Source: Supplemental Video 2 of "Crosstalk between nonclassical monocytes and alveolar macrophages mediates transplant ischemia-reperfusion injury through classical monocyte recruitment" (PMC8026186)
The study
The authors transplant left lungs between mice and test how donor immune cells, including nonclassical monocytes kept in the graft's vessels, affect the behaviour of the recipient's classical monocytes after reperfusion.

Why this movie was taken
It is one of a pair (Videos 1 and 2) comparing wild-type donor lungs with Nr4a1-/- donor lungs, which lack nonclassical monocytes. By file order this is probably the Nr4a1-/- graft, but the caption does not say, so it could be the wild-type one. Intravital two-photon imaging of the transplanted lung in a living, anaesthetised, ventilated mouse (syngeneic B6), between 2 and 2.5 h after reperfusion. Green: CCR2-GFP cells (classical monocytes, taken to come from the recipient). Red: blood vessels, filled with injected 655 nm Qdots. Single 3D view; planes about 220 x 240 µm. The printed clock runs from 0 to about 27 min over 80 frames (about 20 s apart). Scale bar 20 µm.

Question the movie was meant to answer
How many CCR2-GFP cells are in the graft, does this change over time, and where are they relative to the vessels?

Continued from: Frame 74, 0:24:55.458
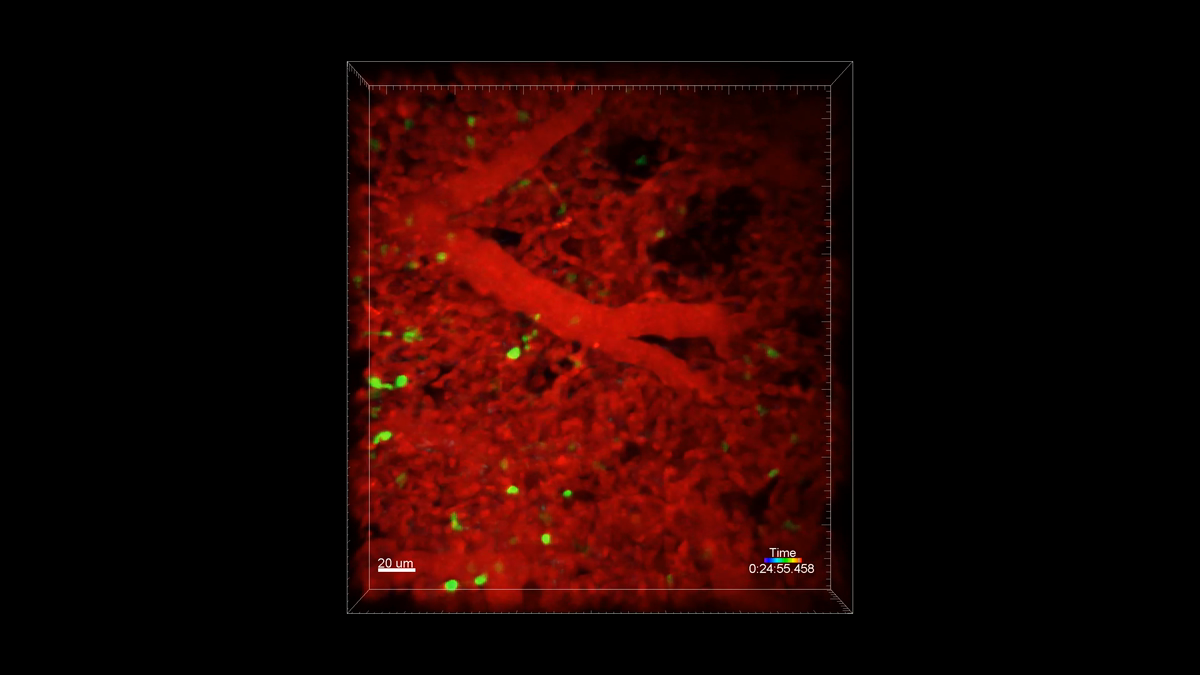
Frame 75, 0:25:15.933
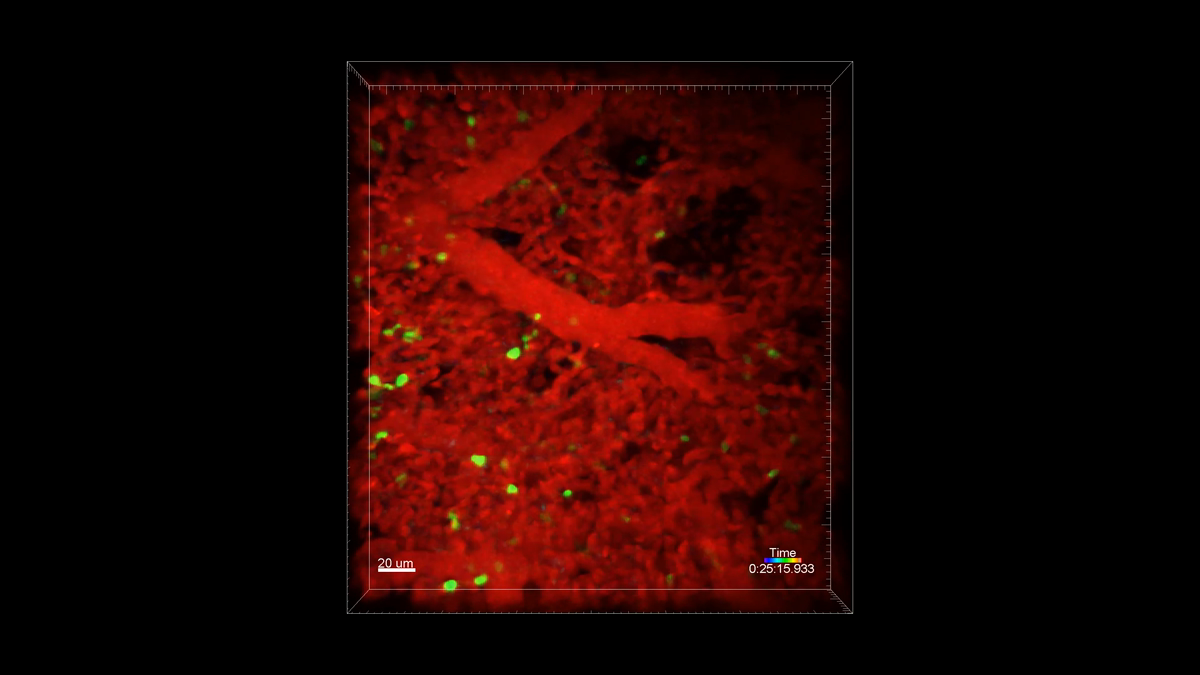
Exchange with the bloodstream continues to offset itself in the capillary bed, so classical monocytes are replaced or repositioned rather than clearly accumulating. A round CCR2-GFP cell in the lower bed is gone within 20 s, while a bright, slightly elongated one lodges about 55 µm away, toward the left-hand cluster. That distance is too great for crawling; flow could have carried the same cell, but two separate cells are at least as likely. A dimmer cell also appears farther right, too recently to call retained.

In the left-hand cluster, the elongated cell's body inches forward about 1 µm while its tail thins toward the stationary round cell, as if the rear is slow to release or is held in a narrow segment. The cell below shortens from about 9 to 6 µm, probably drawing in its tail after its recent jump. Above, a thin, straight signal becomes a bent, two-part one, perhaps a monocyte rounding a capillary bend.

At the large vessel's lower margin, the small signal that has been growing for minutes brightens at a fixed site, so a cell is probably edging into view there rather than being delivered by flow. The branch-point cell and the cell over the vessel hold. The Qdot streak is gone, supporting a transient passing object, whereas the speck at the fork remains.

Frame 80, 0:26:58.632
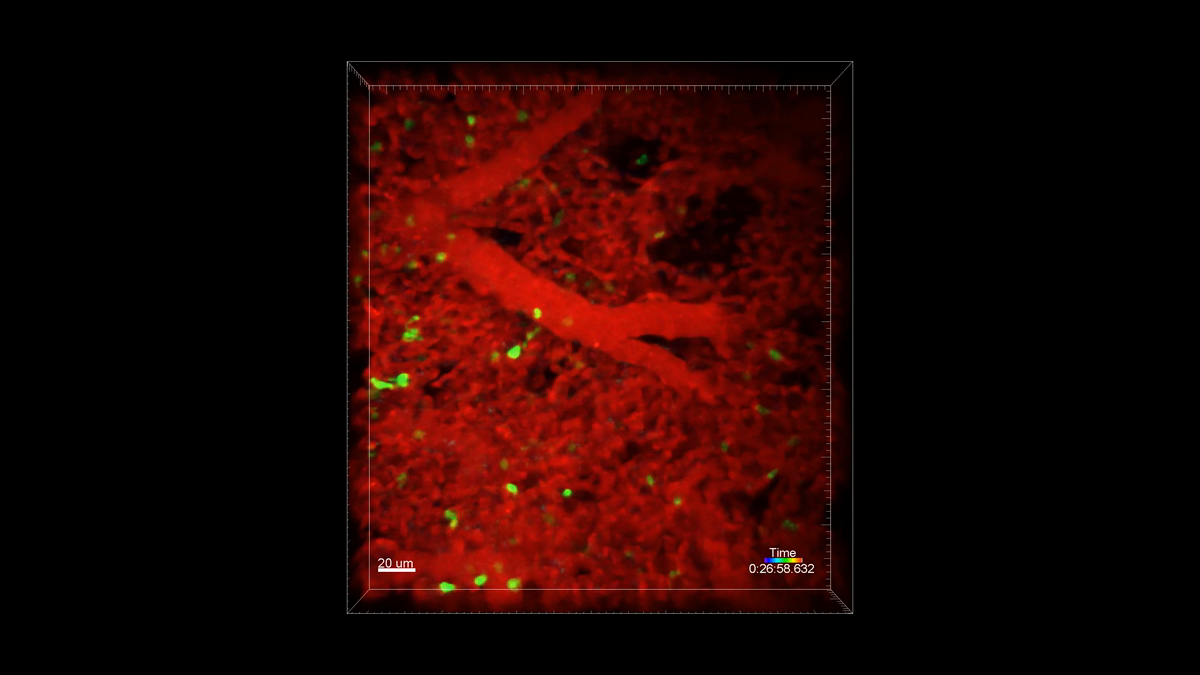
The classical monocytes end the movie still exchanging with the blood over a partly retained population, but recognisable cells are now modestly more numerous, about 40 against about 30 at the start at matched brightness. Two bright CCR2-GFP cells return to flow or leave the imaged depth early: the one below the left-hand cluster within 20 s, and the recent lower-bed arrival within 40 s, after turning upright and shifting about 5 µm. Replacements are a lower-bed cell that holds for at least 40 s and two just seen, one at the lower edge, too new to call retained.

At the large vessel's lower margin, the slowly emerging cell keeps brightening, enlarges and moves about 2 µm onto the vessel. It could be crawling round the wall or entering the lumen; the projection cannot say. In the cluster, the elongated cell reverses: its body moves about 3 µm back toward the round cell and its thin tail refills, so its rear probably stayed anchored. Above, the two-part signal loses its left part while a thin hook extends upward and persists.

The branch-point cell remains after nearly 27 minutes, and the GFP cell persists within the airspace outline, where faint Qdot signal has about doubled since the start, probably an alveolar wall shifting into view, though local leak is possible. Whether missing donor nonclassical monocytes shape this behaviour requires the paired graft.

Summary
CCR2-GFP classical monocytes use the graft's perfused vessels as a reversible holding space. Flow delivers them, narrow segments or adhesion hold them, and they then crawl, move on or return to blood. From 0:00, fixed cells coexisted with cells that came and went within 20–60 s; nearly half of all bright tracks lasted a single time point. Slow creeping was clear by 6:09, and abrupt exits of held cells by 8:12. Over the large vessel, two dim cells were present from the start: one crept about 20 µm, probably became the bright cell seen from 9:34 and detached after 12:38; the other stayed to the end. Cells clustered in the left-hand capillary bed from about 15 min, partly dispersed by 16:44, then regrouped. The round cell below the vessel probably stayed until 22:11. The branch-point cell apparently remained throughout, ending about 8 µm from its start, although replacement is possible. Late on, one cell slowly emerged at the large vessel's margin and another lay inside an airspace outline. Extravasation was never demonstrated.

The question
The movie answers partly. About 30 recognisable CCR2-GFP cells are present at 0:00. They fall to about 20–25 by six minutes with little loss of signal, and stay near there until 16 min. A one-step rise in signal level then complicates comparison, but at matched brightness the count is about 30 at 17–18 min, peaks briefly near 19 min and is about 40 in the last two minutes. So there is early loss and a modest late rise on top of turnover; small focus changes may add to the latter. Most cells lie in the capillary-rich tissue, with few over or beside the large vessel. Abrupt departures support an intravascular position for some, but the single projection cannot place each cell inside or outside a vessel. The paired movie shows roughly three times as many GFP cells in an equal area, about 80–100, as expected if it is the wild-type graft. Genotypes are unlabelled and each is one field, so this is suggestive only.

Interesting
First, monocytes seem to switch between creeping a few micrometres per minute and steps of about 8–15 µm within 20 s. This could mean adhesion alternating with flow-driven release. The vessel crawler moved at up to about 3–4 µm/min, slower than the 10 µm/min reported for nonclassical patrollers in lung (PMC5742122). I am moderately sure; identities are uncertain. Faster imaging with flow tracking and integrin blockade would test it.

Second, the retained group is larger than the bright cells suggest: about fifteen sites, most of them dim, are occupied in at least 70 of the 80 frames, against about 1% of random sites. These could be long-held monocytes, cells becoming macrophages, or autofluorescent cells. Occupancy is fairly sure, identity is not. Photoconversion, spectral controls and macrophage labelling would help.

Third, two late cells are the best candidates for crossing a vessel wall. One emerged over more than six minutes at the large vessel's margin while a hollow-centred cell nearby thinned into a beaded strand pointing toward it; the other moved inside an airspace outline and stayed. The signals are sure, crossing is a guess, because crawling round the wall or a capillary above the airspace could look the same. Depth-resolved sections with an endothelial or epithelial label would decide. A GFP-negative Qdot speck near the fork also persisted all movie, shifting once by 4–5 µm, perhaps an adherent aggregate or a phagocyte.

